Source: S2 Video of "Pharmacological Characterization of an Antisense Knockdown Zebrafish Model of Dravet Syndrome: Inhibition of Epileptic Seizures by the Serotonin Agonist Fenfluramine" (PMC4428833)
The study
The authors inject one- to two-cell zebrafish embryos with a translation-blocking morpholino (9 ng) against scn1Lab, the zebrafish ortholog of the human sodium-channel gene SCN1A. They examine the larvae's morphology, locomotion, brain electrical activity, response to heat, and response to drugs.

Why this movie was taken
It is part of the basic description of behaviour, made at higher resolution than the automated tracker allows. It shows one representative scn1Lab morphant at 6 days post fertilization, with no drug treatment mentioned; companion movies show a 5-day morphant and control larvae at 5 and 6 days. A single larva is in a round glass well (inner diameter 7 mm, depth 2 mm) of embryo medium kept at 28°C, filmed through a stereomicroscope. Greyscale transmitted-light-type view, no fluorescent marker, one panel, no printed clock or scale bar. Per the methods, frames are 200 ms apart (10 ms exposure) for 20 s; the file has 101 frames.

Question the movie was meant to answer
How does a 6-day scn1Lab morphant hold its body and move, if at all, over 20 s, and does anything in its posture or movement look unusual?

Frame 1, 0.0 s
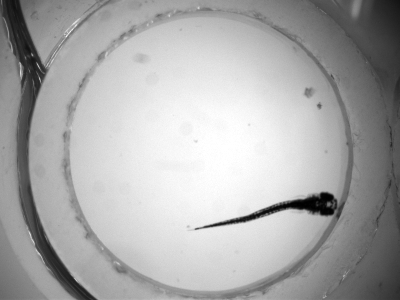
This 6-day zebrafish larva moves by bending its axial muscle: brainstem neurons drive spinal circuits, whose motor neurons contract the left and right myotomes alternately, while the pectoral fins and vestibular reflexes help hold posture. Larvae of this age normally rest dorsal side up between short swim bouts. All this firing depends on voltage-gated sodium channels. The morpholino reduces translation of scn1Lab, one of these channels; in mammals, losing SCN1A function impairs inhibitory interneurons especially, leaving networks prone to seizures. Whether that explains this fish's behaviour cannot be read from posture alone. Tail beats last only tens of milliseconds, so sampling every 200 ms will catch postures and displacements rather than whole beat cycles.

At the start the larva is upright, seen from above with both pigmented eyes flanking the head symmetrically, so its balance looks intact. Its snout is almost at the well wall. The trunk is not straight but holds a shallow S-shaped bend, and the pectoral fins show as faint membranes beside the anterior trunk. The sharp outline suggests little body motion during the exposure. One frame cannot separate a sustained muscle contraction or fixed curvature from a moment within a swim; whether the bend persists will distinguish these.

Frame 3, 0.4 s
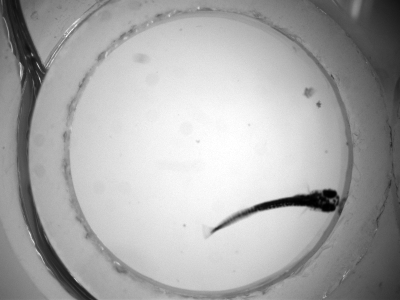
The larva is actively contracting its axial muscle, but the movement barely shifts its head. The S-bend holds and deepens slightly behind the head at 0.2 s. By 0.4 s a single arc, concave along one flank, has replaced it, so the starting shape was not a fixed curvature. Myotomes along that flank are probably shortening more than their opposite partners, driven by one-sided motor-neuron firing. The caudal fin, edge-on before, now shows as a fan, so the tail has twisted about its long axis while the head stays nearly upright. The blurred tail fits rapid motion, though tilting out of focus could contribute. Both pectoral fins now stand out from the body.

The snout stays at the wall, which may block any thrust. A turn or struggle against the wall could therefore look like this, as could a poorly coordinated or seizure-like contraction. Whether the twisting recurs, and also occurs away from the wall, would help separate them.

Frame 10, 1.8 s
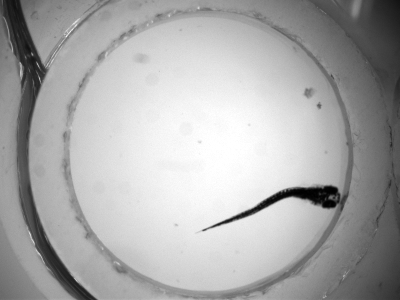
The larva fires its axial muscle in brief, separate episodes. By 0.6 s the one-sided arc has relaxed: the rear trunk is straight with the caudal fin edge-on, while the shallow bend behind the head, about 30°, is as it was at the start. This posture changes little through 1.2 s. At 1.4 s the rear half of the tail curls, blurs and shows its fan again, while one pectoral fin stands out; by 1.6 s both have returned. The twisting therefore recurs after about a second. A particle behind the tail shifts about 0.1 to 0.2 mm away from the fish with each episode, so the tail is probably pushing water backward, yet the snout stays at the wall, which fits blocked thrust.

At 1.8 s the bend deepens to about 45°, toward the same flank, and within the same 200 ms the eye on the concave side becomes more exposed. The head has therefore begun to roll with that side up, and balance is no longer intact. A mild bend may be the baseline, with its changing depth suggesting varying muscle tone more than rigid curvature. Swim attempts against the wall and seizure-like twitches both remain possible.

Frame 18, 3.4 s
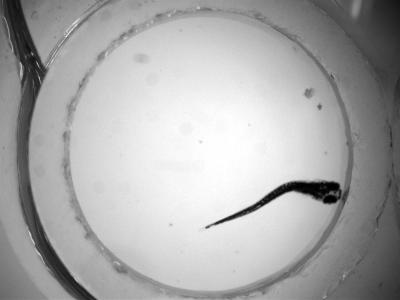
The larva repeats a cycle: a brief tail burst eases the bend and rights the body, then bend and roll build up again. Bent and rolled until 2.2 s, it curls its tail at 2.4 s with the caudal fan open, the third such burst at roughly one-second spacing, and a particle behind it again moves away. By 2.6 s the bend has eased from about 45° to 30° and both eyes are symmetrical. The bend then returns toward the same flank, reaching about 47° by 3.4 s, while the eye on the concave side becomes more exposed, so the head is rolling again.

This build-up suggests graded postural activity rather than a fixed curve. In other larval zebrafish, a vestibular reflex bends the trunk toward the upward ear to counter roll (PMC10006170); the direction here fits, so the bend could be compensation for unstable balance, though asymmetric muscle tone could equally cause the roll. The bend never disappears even when the eyes are level, which leaves room for some one-sided tone. The repeated bursts could be righting or swim attempts or seizure-like twitches; the snout remains at the wall.

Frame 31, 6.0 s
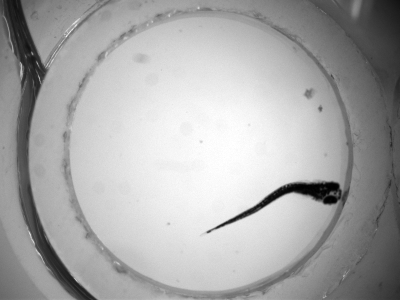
The larva holds its bend while tail and fins make small, repeated movements. The curve behind the head stays at about 44 to 48° toward the same flank for the whole 2.6 s, with the concave-side eye still more exposed. A hold this long fits low-level, tonic motor drive, probably to slow muscle fibres, either opposing the roll or reflecting uneven tone. Passive curvature is less likely, since the bend eased earlier.

Three tail flicks run on top of this posture. At 4.8 s the tail tip bends toward the convex flank, at 5.4 s roughly the last quarter of the tail curls toward the concave flank, and at 5.8 s the tip bends toward the convex flank again; the tail is straight in the frames between. The pectoral fins also stand out at 4.0, 4.8 and 5.0 s, and more faintly at 5.4 and 5.8 s. Between about 5.2 and 6.0 s the trunk is rolled slightly less than at 4.2 s, so any righting was partial. A particle near the tail moves less than 0.1 mm throughout, so little water was pushed.

Motor neurons therefore fire to both sides of the tail while the front of the trunk holds still. These could be weak swim or righting attempts or small twitches; no sustained convulsion is visible, and the snout stays at the wall.

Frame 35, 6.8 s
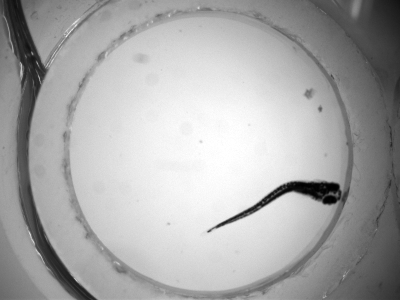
The larva makes no tail burst here. Instead it keeps the same-sided bend, and its roll slowly deepens along the trunk. The curve behind the head sharpens slightly by 6.8 s, while a pale line between pigment stripes becomes clearer on the concave side of the rear trunk, as expected if that flank is turning upward. The concave-side eye was already exposed and hardly changes, so the trunk now seems to be following the head's roll.

Bend and roll growing together without a burst support a link between them, but still do not show which drives the other: a vestibular reflex may be countering the roll, or uneven muscle tone may be causing it. Poor buoyancy could also destabilise the fish; scn1Lab mutants often fail to inflate the swim bladder, though its state cannot be judged here. The pectoral fin on the convex side stands out faintly at 6.2 s, at most a small adjustment. The snout stays at the wall, with no visible convulsion.

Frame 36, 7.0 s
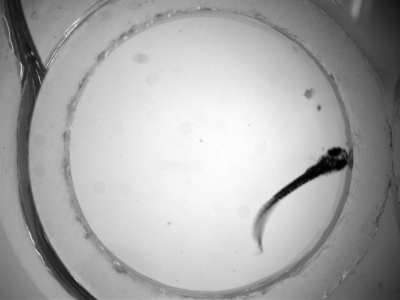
The larva breaks its held posture with its strongest contraction so far, and this time the body moves. Within 200 ms the head slides about 0.9 mm along the wall and swings toward the previously convex flank. The bend behind the head straightens while the rear tail curls toward the usual concave flank, its blur and broad outline indicating fast bending with twist. Fast muscle fibres have probably been recruited over the weaker postural drive, and the wall seems to redirect thrust sideways as well as block it.

The roll has also reversed: the opposite eye is now the more exposed. The burst has therefore carried the larva past upright, rather than simply righting it as earlier bursts seemed to. Roll is not locked to one side, which weakens fixed one-sided muscle tone as its sole cause and favours unstable balance. A turn, a righting attempt that overshoots and a seizure-like jerk all remain possible; one sampled burst is not a convulsion.

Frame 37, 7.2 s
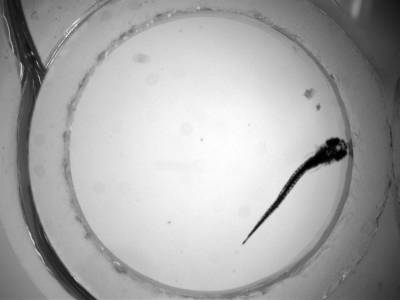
The larva ends the burst within 200 ms and comes back close to upright. The rear tail, curled and blurred at 7.0 s, is now straight, sharp and edge-on, so the fast muscle drive has probably stopped and the twist has unwound. The eyes flank the head almost evenly and pale lines show along both sides of the trunk's dark midline stripe, so the overshoot in roll was brief. The pectoral fins trail faintly on both sides and may be helping to brake or steady the body. The head slides only about 0.2 mm farther along the wall.

The bend behind the head still points toward its usual flank but is shallow, clearly less than during the long rolled hold. A level fish with little bend is what a reflex that bends the trunk in proportion to roll would give. The small bend that remains could be one-sided tone or a leftover of the swim movement. A single burst followed by quick recovery looks more like a swim or righting attempt than a sustained convulsion, but does not exclude a brief seizure-like jerk.

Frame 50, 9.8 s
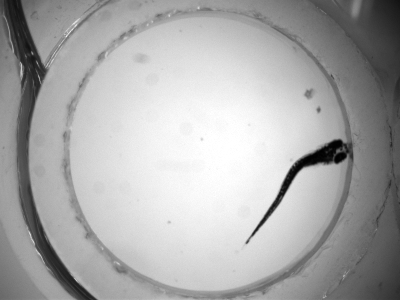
The larva falls back into its rolled, bent posture without a visible tail burst, then keeps making small corrections that do not last. By 7.6 s the usual concave-side eye is again the more exposed, and the bend behind the head has roughly doubled toward the same flank. Bend and roll thus return together, within about 200 ms of each other, as expected if one drives the other. The posture is probably held by tonic, slow-fibre axial activity balanced against a tilting force.

The pectoral fins remain active: they stand out at 8.2 and 9.4 s, and on the concave side at 8.8 s. Each time the trunk shifts slightly back toward level, then sinks into its deeper roll again within about half a second. The head stays tilted throughout, so these strokes may be balance corrections too weak to right the fish, although water stirring at the skin is another known use of larval fins (PMC4097112).

The prompt return of the tilt to the same side shows a clear bias, which uneven muscle or vestibular drive, or contact with the wall, could produce. The snout stays at the wall, with no sign of a convulsion.

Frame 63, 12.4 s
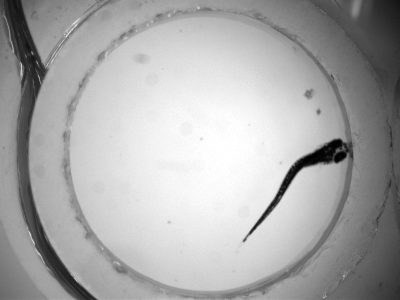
The larva stays in its preferred rolled, bent posture for another 2.6 s, with the bend still toward the usual flank and the concave-side eye still the more exposed. Within that hold the trunk rocks: its roll eases at 10.2 s, is deeper at 10.6 s with a clearer pale line along the rear trunk, eases at 11.2 and 11.8 s, and is deep again by 12.4 s.

The pectoral fins act without any obvious tail burst: one shows on the concave side at 11.2 s, and both stand out faintly at 11.6 s. The roll eases in the same frame or the next. Fin motor neurons therefore remain active, possibly making small balance corrections that never right the fish. Some rocking shows no fin, but a stroke could easily fall between frames. A nearby particle drifts slowly away, about 0.3 mm over the interval, so little water was pushed.

A tonic axial hold with repeated weak adjustments fits better than a sustained contraction alone. It does not separate vestibular compensation from one-sided tone, and no convulsion is visible.

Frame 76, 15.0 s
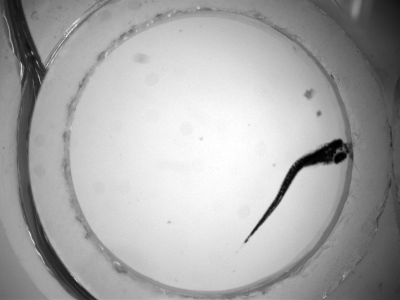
The larva breaks about 2 s more of posture holding with a brief tail burst that does not move it and eases its tilt only for a moment. From 12.4 to 14.4 s the bend stays toward the usual flank while the trunk keeps rocking: the rear trunk's pale line almost vanishes at 12.6 and 13.8 s and is clearest at 13.6 s. A pectoral fin shows faintly on the convex side at 13.2 s.

At 14.6 s the rear tail curves and blurs, the caudal fin opens into view as the tail twists, and the concave-side pectoral fin stands out. Tail and fin motor neurons are therefore probably active together. By 14.8 s the tail is sharp and edge-on and the pale line has gone, so the trunk has rolled slightly back toward level. By 15.0 s it is starting to roll again, and the front bend and eye asymmetry persist throughout. The nearby particle keeps drifting without a clear jump, so this burst produced little detectable flow there.

Posture and phasic tail movement can thus run side by side: a burst need not reset the bend. A failed righting or swim attempt, or a brief seizure-like twitch, would fit; a sustained convulsion would not.

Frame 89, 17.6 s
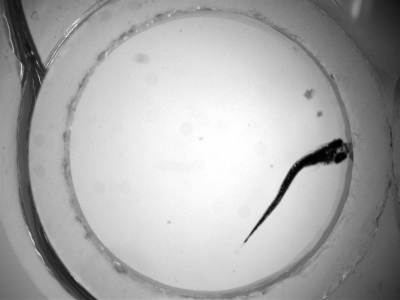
The larva settles back into its rolled, bent posture, and only its pectoral fins clearly act. At 15.4 s both fins stand out from the trunk while the tail stays straight and sharp; by 15.8 s they are folded or too faint to see, and at 16.0 s both stand out again. Fin motor neurons can therefore be recruited repeatedly without a visible tail burst, as at 11.6 s.

The bend stays toward the same flank and the concave-side eye remains the more exposed, so the head is never righted. The trunk does respond a little: the pale line along its rear part is clear at 15.4 s, gone at 15.6 s and partly back by 15.8 s. It fades again at 16.6 s, with no fin caught in that frame, and is at its clearest at 17.0 s. The strokes may therefore help roll the trunk back briefly, though the timing does not prove it. In other larval zebrafish, pectoral fins mainly stir water over the skin, aiding gas exchange, and are not needed for roll stability during slow swimming (PMC4097112).

A nearby particle drifts slowly without a jump. Sustained low-level axial drive, with the wall possibly helping to hold the head, still fits. No convulsion is visible, although brain activity cannot be judged from stillness.

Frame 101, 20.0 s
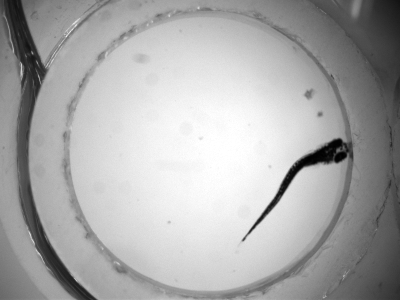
The larva ends the movie still holding its rolled, bent posture, with no visible tail burst for 2.4 s. The bend behind the head stays toward the usual flank, the concave-side eye remains the more exposed, and the snout stays at the wall. Pectoral fins stand out faintly at 18.0 and 18.4 s, and one on the convex side at 19.0 s. At 19.0 s the trunk's pale line fades, then is very clear again by 19.8 s, so the trunk still rocks slightly toward level and back while axial drive stays tonic. The nearby particle drifts slowly.

Over 20 s, this fish spends most of its time bent and tilted, with short, irregular tail bursts and flicks, only one of which clearly moves it, and recurrent fin strokes. Because the bend eases and the fish briefly levels itself, the posture is not a rigid deformity. A tonic bend held against poor balance is the likeliest reading: bladder-deflated larvae keep up a righting bend without recovering (PMC10006170). One-sided muscle tone and wall contact remain possible contributors. No sustained convulsion appears, but brief seizure-like twitches cannot be excluded without brain recordings, nor can this one larva tie the posture to scn1Lab loss.

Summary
A larval zebrafish swims by contracting its axial muscle alternately on the two sides, under hindbrain and spinal control, while vestibular reflexes help it stay upright. This morphant mostly held a bend just behind the head, toward one flank, with its body rolled so that the concave-side eye was exposed. Short tail bursts interrupted this posture at about 0.4, 1.4, 2.4, 7.0 and 14.6 s, with smaller tail flicks at 4.8, 5.4 and 5.8 s, alternating in direction. The fish was level at first and began to roll by 1.8 s; the 2.4 s burst eased the bend from about 45° to 30° and leveled it briefly. The 7.0 s burst slid the head about 0.9 mm along the wall and reversed the roll; the fish was nearly level and only slightly bent at 7.2 s but tilted and bent again by 7.6 s. The 14.6 s burst eased the trunk's roll only for a moment. Pectoral fins stood out repeatedly, often without a tail burst (4.0, 8.2, 11.6, 15.4, 16.0 s), and the trunk rocked slightly toward level and back. The bent, rolled posture lasted to 20.0 s. A tonic, probably slow-fibre bend held against poor balance fits best.

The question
The movie answers this clearly for this one larva's posture, but only partly for its movement. The fish is mostly bent and rolled (3.4, 12.4 and 20.0 s), unlike the companion 6-day control with an inflated swim bladder, which stays mostly straight and upright and swims often. The companion control without an inflated bladder, however, also holds a bend behind the head and swims little, so the posture is not specific to scn1Lab loss. Other scn1Lab models lack an inflated bladder (PMC7058281). The curve is not fixed, since it eases at 2.6 s and nearly straightens at 7.0 s. Movement is sparse and irregular, with little travel except at 7.0 s, whereas the companion 5-day morphant travels widely. No sustained convulsion is visible. Sampling every 200 ms misses individual tail beats, and wall contact may block swimming, so seizure-like twitches cannot be told from failed swim or righting attempts.

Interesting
First, bend and roll rise and fall together: the bend is shallow when the fish is level (0.6, 7.2 s) and deep when it is rolled. In other larvae a vestibular reflex bends the trunk toward the upward ear; with a deflated swim bladder the bend persists but cannot right the fish (PMC10006170). That matches this posture. I am fairly confident of the match, less of the cause, since some bend remains when the fish is level and the bladder cannot be seen through the dark body. Side-view filming with bladder imaging, imposed tilts and bilateral motor-nerve recordings would test this.

Second, fin strokes tend to coincide with or precede slight, short-lived easing of the trunk's roll (8.2, 11.2, 15.4 to 15.6 s). They may be failed righting attempts, or fins stirring water for gas exchange (PMC4097112). Confidence is moderate, because many strokes are probably missed between frames. High-speed filming with simultaneous brain recordings could separate balance, ventilation and seizure activity.

Third, tail flicks and bursts can leave the front bend intact (5.4, 14.6 s), so tonic posture and phasic movement may be controlled partly independently. In scn1Lab knockouts, fast burst movements exceed those of bladder-less controls (PMC7058281), so burst speed, not posture, may be the better sign of the channel's loss. Filming many morphants and matched bladder-less controls would show whether that holds here.

